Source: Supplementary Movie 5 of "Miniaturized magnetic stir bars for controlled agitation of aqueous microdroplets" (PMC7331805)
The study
The authors make micrometre-scale magnetic rods (silica-coated chains of iron oxide nanoparticles, called MNBs), drive them with an alternating magnetic field from two orthogonal pairs of coils, and test their use in water droplets and in droplets of Xenopus laevis egg extract.

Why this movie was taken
It is the field-on recording, to be compared with a recording without stirring (Movie 4). Polydisperse droplets of metaphase-arrested (CSF) egg extract contain MNBs and rhodamine-labelled tubulin, which reports microtubules. Single-panel spinning-disk confocal fluorescence, 63x objective, one frame every 503 ms; the colours appear to be a false-colour intensity scale (black/blue low, yellow/white high). The field is driven at 0.1 Hz. The printed clock is t/T, time in units of T, taken here as the 10 s drive period; it runs from 0.0 to 5.9, about 59 s. The rods are not marked by a label in the frames. Scale bar 20 µm.

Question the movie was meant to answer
How do the labelled microtubules, and the droplet contents around them, behave over time while the magnetic field is on?

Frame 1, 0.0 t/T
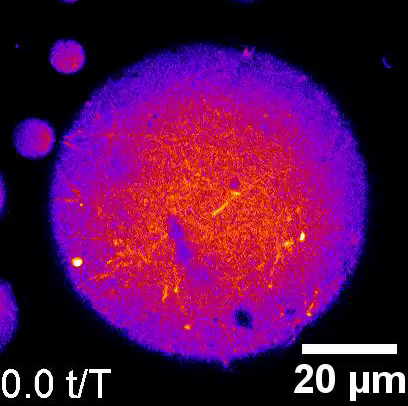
Each droplet is a cell-sized compartment of Xenopus egg cytoplasm held in metaphase by CSF, which keeps Cdk1-cyclin B activity high. In such extracts microtubules are generally short-lived, growing and collapsing within tens of seconds, while motors and crosslinkers gather them into bundles or asters. Rhodamine-tubulin reports both free subunits and polymer, so the diffuse signal is not all microtubules. The oscillating field should turn the magnetic rods, and the experiment asks whether that motion drags cytoplasm and microtubules along or breaks up their arrays.

At the start, the large droplet, about 65 µm across, already holds polymer. A straight filament or bundle some 7 µm long lies near its centre, shorter ones are scattered through the lower half, and a few fibres fan inward from the edge facing a small neighbour, perhaps anchored or nucleated there. The compact brightest spots could be dense microtubule foci or tubulin aggregates. Tubulin signal is richest centrally and weaker toward the rim, although droplet curvature and optics may contribute. An elongated, tubulin-poor region below the centre and a rounder one near the lower edge exclude the label; either could be a rod cluster, membrane or lipid. One frame cannot show whether anything is moving.

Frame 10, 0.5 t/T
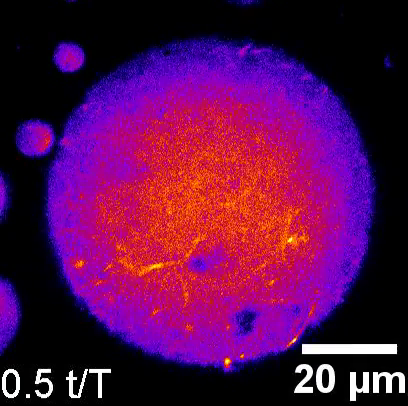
The field appears to be turning something inside the droplet without stirring the cytoplasm as a whole. The elongated tubulin-poor body below the centre first swings from steep to shallower, then contracts to a compact spot with a faint shadow by half a period. This makes a rod or rod cluster more likely than a passive inclusion, though tilting out of the section could also shorten it. The void near the lower edge and the inner focus on the right stay almost in place, so no bulk circulation is evident.

Around 0.3 t/T the central bundle appears joined to a line over 20 µm long; its upper part then disappears, leaving a kinked bundle beside the turning body. Microtubules in egg extract grow about 20 µm per minute [PMC5814149], so polymerization cannot explain this. Bundles probably moved or bent into the section, but the large droplet's outline widened as small neighbours' narrowed, so the focal plane shifted too. That shift could also explain why the bright focus near the left rim and the outer one on the right dim steeply after about 0.25, why a compact tubulin mass appears at the lower rim by 0.4, and why a rim fibre appears as the left-edge fan is lost.

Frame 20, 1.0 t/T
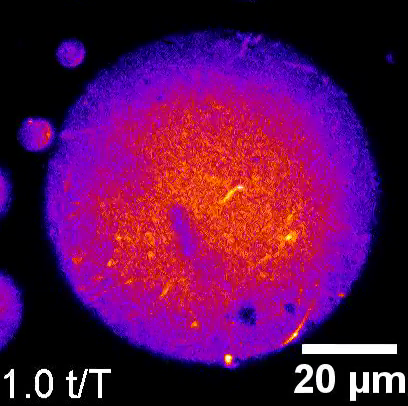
The magnetically driven body completes one cycle and returns to roughly its starting posture, taking nearby microtubules with it. From 0.5 to about 0.7 t/T it barely changes, then within 1–2 s it lengthens from a compact spot about 8 µm long to a steep, tubulin-poor rod of 12–16 µm. Its lower end stays near the old spot, so it probably pivots into the section rather than travelling through the cytoplasm.

Over the same switch the kinked bundle vanishes and a straight bundle 5–8 µm long appears near the droplet centre, much as at 0.0. Disassembly and regrowth timed this closely to the rod are unlikely; more likely, linked or entangled bundles swing in and out of the section. The large droplet still widens slightly as its neighbours narrow, so focus has not simply returned and reversible motion is now the better explanation.

The right focus, lower voids and rim fibre keep their places within the droplet, so the disturbance is strongest near the rod. The left focus keeps fading and the mass at the lower rim keeps brightening, probably as the section drifts.

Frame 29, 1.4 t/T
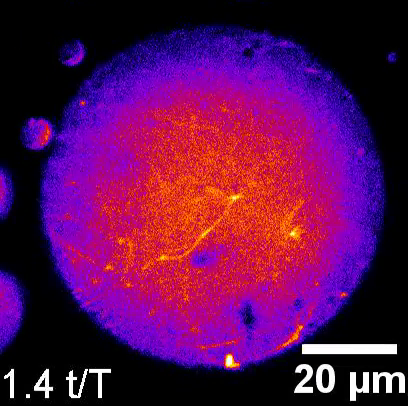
The rod and its neighbouring microtubules repeat the first cycle's behaviour, which strengthens the case for reversible mechanical motion. The tubulin-poor body swings about 30–40° over the first 2–3 s, then shortens to a compact spot within about 1.5 s, staying near its former lower end. That fits pivoting out of the section.

While the rod is extended, the central bundle shows a short lower arm and a faint second arm that runs from its bend away from the rod, seen from 1.0 to 1.25. As the rod shortens, the faint arm goes and the lower arm extends along the rod's upper flank into a bent line of about 25 µm, most of it appearing within 0.5 s. Polymerization is far too slow, so an existing bundle was probably pulled or rotated into the section. Its return at the same phase suggests it is linked to the rod through entanglement or the surrounding cytoplasm, without proving direct attachment.

The right focus shifts only about 1 µm, so there is still no bulk circulation. One lower void narrows and lengthens, so it may be a second rod cluster rather than a passive inclusion. New fibres near the left and lower rim could reflect continuing focus drift, as the large droplet's outline widens again.

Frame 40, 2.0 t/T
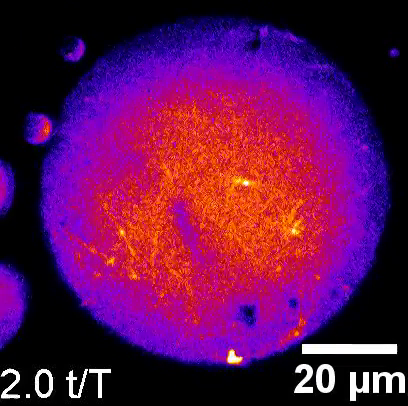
The magnetic body completes a second cycle, again sweeping the adjacent microtubules along with it. It stays compact until about 1.8 t/T, then within roughly 1 s extends into a steep tubulin-poor rod more than 10 µm long, its lower end near the old spot. This again fits a pivot into the section, and its weaker contrast by 2.0 may mean it is lying partly out of focus.

The central bundle changes just before the switch, its kink beside the rod straightening at 1.7–1.8 t/T, perhaps as tension or rotation builds. It then disappears apart from a bright piece about 5 µm long at its former upper end. Microtubules in egg extract shorten at about 0.6 µm per second [PMC5814149], too slowly to remove so long a line in 1–2 s, so displacement out of the section is the likelier cause.

A straight fibre about 12 µm long comes into view between the left focus and the rim from 1.8, again faster than growth allows. The side foci shift only about 1–2 µm, much of it shared with neighbouring droplets, so bulk stirring remains undetected. The lower void rounded up well before the switch and then held its place, weakening the suggestion that it is a second rod cluster.

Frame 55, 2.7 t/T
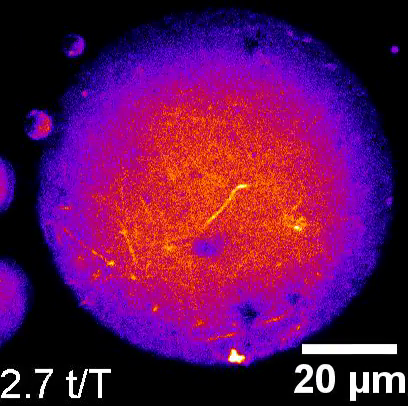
The magnetic body enters a third cycle, and the central bundle responds at the same phase but less completely. The tubulin-poor rod turns about 40° shallower by 2.3 t/T, then shortens within about 2 s to a spot some 6 µm across, near its former lower end. It holds there until 2.7 t/T, as expected if it has tilted out of the section.

While the rod swings, only the bundle's upper piece shows; as the rod shortens, a bent line about 12 µm long appears, too fast for polymerization. It spanned about 25 µm at this phase last cycle and now stops short of the rod. Its far part may lie out of focus, or it may have shrunk, broken or slipped free.

Fibres along the lower rim emerge from about 2.1 t/T and persist. Similar ones appeared at 1.4 and were gone by 2.0, so cyclic displacement or focus oscillation explains them better than the steady drift suggested earlier. The side foci and lower voids move less than about 1 µm, so bulk stirring remains undetected.

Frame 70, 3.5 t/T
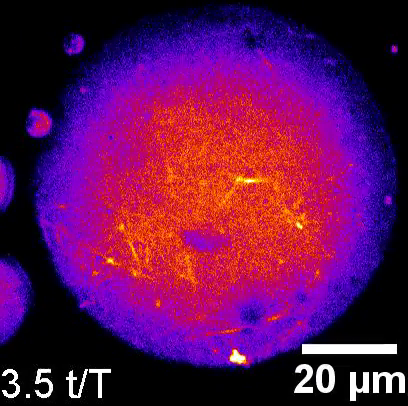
The magnetic rod starts a fourth cycle, while the microtubules near it follow the same phase more weakly. Between 2.8 and 3.0 t/T the tubulin-poor body extends into a steep rod, turns shallower through 3.3, then shortens to about 10 µm by 3.5. It stays longer than the compact spot of earlier half-cycles, perhaps because it lags or is cut at a different height.

The central bundle loses its lower arm as the rod extends, and only a faint 5–6 µm arm has returned by 3.5. The visible response is smaller than in the last two cycles, so the bundle may be leaving the section, depolymerizing or losing its link to the rod.

A short fibre patch below the rod emerges around 2.8 and persists through the swing. At typical growth rates a microtubule would add under 3 µm in this interval, so displacement or focus drift likely contributes. The lower-rim fibre weakens at about 3.0, as the rod extends, and is back by 3.3, which fits displacement in step with the drive; the droplet outline is now almost constant, so steady drift explains less. The side foci still shift under 1 µm, so no bulk stirring appears.

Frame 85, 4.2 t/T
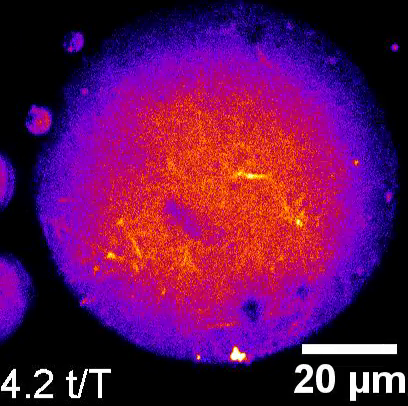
The magnetic rod completes its fourth cycle and enters the fifth, but it no longer tilts out of view as completely. The tubulin-poor body is shortest at about 3.7 t/T, still 8–9 µm long, then between 3.8 and 4.0 steepens and lengthens to about 11 µm before turning shallower again by 4.2. Its timing still follows the drive, so a changed tilt or a different level of section is more likely than loss of magnetic response.

The central bundle's lower arm first brightens to a peak just after 3.5, so its response was late rather than absent. It stays in view until 3.8 and is lost within about half a second as the rod extends, while its bright upper piece stays about 7 µm long. This again suggests displacement, since the two parts would hardly disassemble so selectively every cycle.

A small tubulin focus shows beside the rod's end from about 3.6 to 3.9, then goes as the rod extends; the fibre between the left focus and the rim also flickers in near 3.8. The fibre beside the lower void fades and its neighbour weakens by 4.2, making steady focus drift alone a poor explanation. The patch below the rod spreads slightly but persists. The side foci move about 1 µm, mostly with the neighbouring droplets, so no bulk stirring appears.

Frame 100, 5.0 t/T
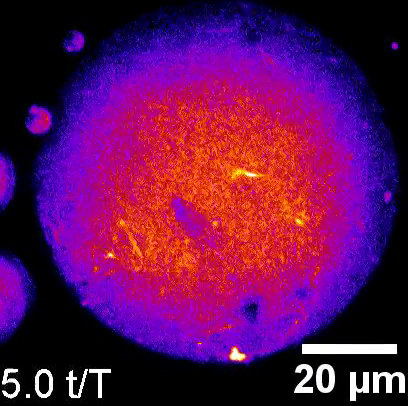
The magnetic rod completes its fifth cycle, and the central bundle's response recovers. The tubulin-poor body turns gradually until about 4.3 t/T, then within about 1 s reaches its shallowest posture near 4.5, about 10 µm long. It creeps back only slightly until 4.8, then swings steep within about 0.5–1 s and briefly lengthens to about 12 µm before 5.0. The steepening is thus quicker than the return, as if something holds the rod until it gives way.

As the rod shortens, the bundle's lower arm reappears, reaching 6–7 µm and brightest around 4.7–4.8, and it vanishes as the rod extends. This weakens my earlier idea that the response shrinks each cycle; the bundle has evidently not depolymerized or broken free, and variable alignment with the section now explains its weak cycles better.

The small tubulin focus seen beside the rod around 3.6–3.9 returns by 4.7 and is still visible at 5.0, perhaps a bundle cut end-on. The left fibre again joins the focus above it, as it did before 4.0, so it was probably carried back into the section rather than grown. The lower-rim fibre is clearest at 4.6–4.8, then fades. The side foci move under 1 µm, so the disturbance is strongest near the rod.

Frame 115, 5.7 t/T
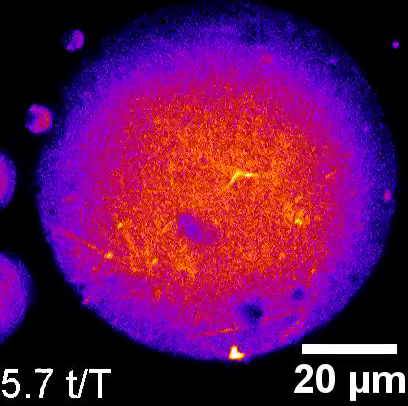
The magnetic rod repeats its swing in the sixth cycle, and several microtubule structures return at the same phase, so it disturbs its surroundings locally and mostly reversibly. The tubulin-poor body turns shallower throughout, slowly until 5.3 t/T and then faster, and by 5.5 it has shortened from about 14 to 10 µm as its upper end draws toward the lower one. It briefly looks bent, as a flexible chain or cluster of rods might when tilting out of the section, and by 5.7 it has begun to steepen again.

The central bundle's lower arm returns with that shortening, is clearest at 5.6 and retracts slightly by 5.7. A faint second arm, running from the bend away from the rod, shows intermittently, best at 5.1–5.3 and 5.6, as it did around 1.0–1.25. The lower-rim fibre fades around 5.3 and returns by 5.5. The focus beside the rod dims, returns, then fades again, so it probably moves in and out of the section.

The fibre about 11 µm long between the left focus and the rim, seen at 1.8–3.0 and lost by 4.0, comes back within about 3–5 s, too fast for typical growth, so it was probably displaced or brought back into focus. The side foci scarcely move, so bulk circulation remains undetected.

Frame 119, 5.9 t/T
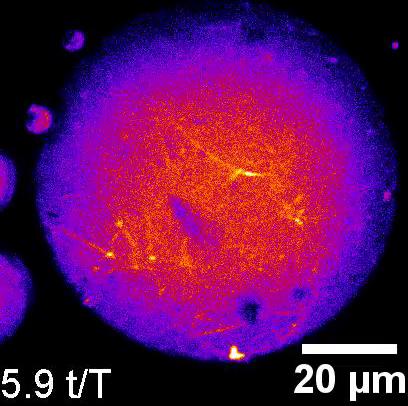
The magnetic rod ends its sixth cycle with the expected swing, and the central microtubule bundle again shows more of one arm and less of the other. The tubulin-poor body barely changes until 5.8 t/T, then steepens and lengthens from about 11 to 13 µm by 5.9, its lower end staying near its old position.

As it does so, the bundle's lower arm retracts to a stub, and the faint second arm, roughly 17 µm long, strengthens from the same bend, running away from the rod. It gains most of its contrast within 1–2 s, whereas growing that far would take nearly a minute, so an existing bundle probably tilted into the section. The same exchange ran in reverse between 1.2 and 1.4, which supports two arms tilting together. The last frame is sharper, which may help reveal this arm and the fibre below the left focus.

The side foci and lower voids still move less than about 1 µm. Over six drive periods, the rod mainly rocks its surroundings reversibly, with no detectable bulk circulation or lasting break-up of the central bundle. In the unstirred recording of what appears to be the same droplet, the tubulin-poor body keeps its place and tilt for as long, so the rocking can be credited to the field.

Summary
CSF-arrested egg extract keeps microtubules dynamic, while motors and crosslinkers gather them into bundles. Here a tubulin-poor body, probably a rod or rod cluster, disturbs that cytoplasm once per drive period. It extends steeply near whole periods (0.0, 1.0, 2.0, 5.0, 5.9 t/T), swings shallower over about 4 s, then shortens to a spot around mid-cycle (1.4, 2.7), consistent with pivoting out of the section. Shortening is less complete after about 3.5.

The central bundle answers in phase. In the first cycles a short lower arm is visible beside the extended rod (0.0, 1.0) and lengthens as the rod shortens, to about 25 µm at 1.4; from 2.0 on it shows mainly while the rod is short, reaching 12 µm at 2.7. It was weak around 3.5 but recovered by 4.7, and a second, fainter arm came and went near 1.0–1.25, 5.1–5.3 and 5.9. These changes take seconds or less. Extract microtubules grow about 0.35 µm and shorten about 0.6 µm per second [PMC5814149], so displacement through the section is likelier. The droplet's outline widens from about 67 to 73 µm, almost all of it by 2.2, indicating focus drift. Over that time a bright focus near the left rim fades and a bright tubulin mass appears at the lower rim, so neither need be assembly or loss.

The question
The movie answers this largely. Microtubules near the magnetic body are repeatedly displaced with the drive, and the central bundle survives six cycles, longer than the 16–20 s mean lifetime of single microtubules in extract spindles [PMC5814149]; 1.4, 2.7, 5.0 and 5.9 show its contrasting states. The rest of the contents rock rather than circulate. At the drive frequency the body's centre moves with an amplitude of about 4 µm, the left foci and larger lower void, 14–20 µm away, about 0.5–0.6 µm, and the right focus hardly more than a neighbouring droplet (0.1–0.2 µm). In the unstirred Movie 4, apparently of the same droplet, the body stays put and no structure oscillates at this frequency, so the field causes the rocking. Slow net flow cannot be excluded, because structures drift 2–4 µm over the minute, partly with the neighbouring droplets. A single drifting section cannot separate rotation, flow and focus change, and the rods are unlabelled.

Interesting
First, the magnetic body does not turn about its middle: its upper end swings some 8–11 µm and its lower end 5–7 µm, and it steepens in 1–1.5 s but returns over about 4 s. The cytoplasm, a microtubule array or another particle may hold one end until it slips. In living cells, hindered magnetic wires also swing back and forth with a quick return [PMC4728338]. I am moderately confident of the asymmetry but unsure of the holding, since tilt through one section or the drive waveform could mimic it. Fast z-stacks with labelled rods, with and without nocodazole, would test this.

Second, the bend in the central bundle persists while its visible arms change, one strengthening as the other goes. It could be a crosslinked junction, mechanically linked to the rod, whose arms tilt together. Such coupling fits egg cytoplasm in which interphase asters behave as a mechanically integrated gel [PMC7759381]. I have moderate confidence in the coupling, low in the junction. Volumetric imaging, laser cutting of an arm and inhibition of Eg5 or dynein would help.

Third, both small neighbouring droplets hold more tubulin on the side facing the large droplet, with or without stirring, so the field is not the cause. In one, a tubulin-poor notch appears opposite as its section narrows (2.7, 5.9), so the section may have reached an excluded region near its top or bottom. An off-centre microtubule array or excluded organelles could do this. My confidence is low; z-stacks with EB1 and membrane labels would distinguish them.

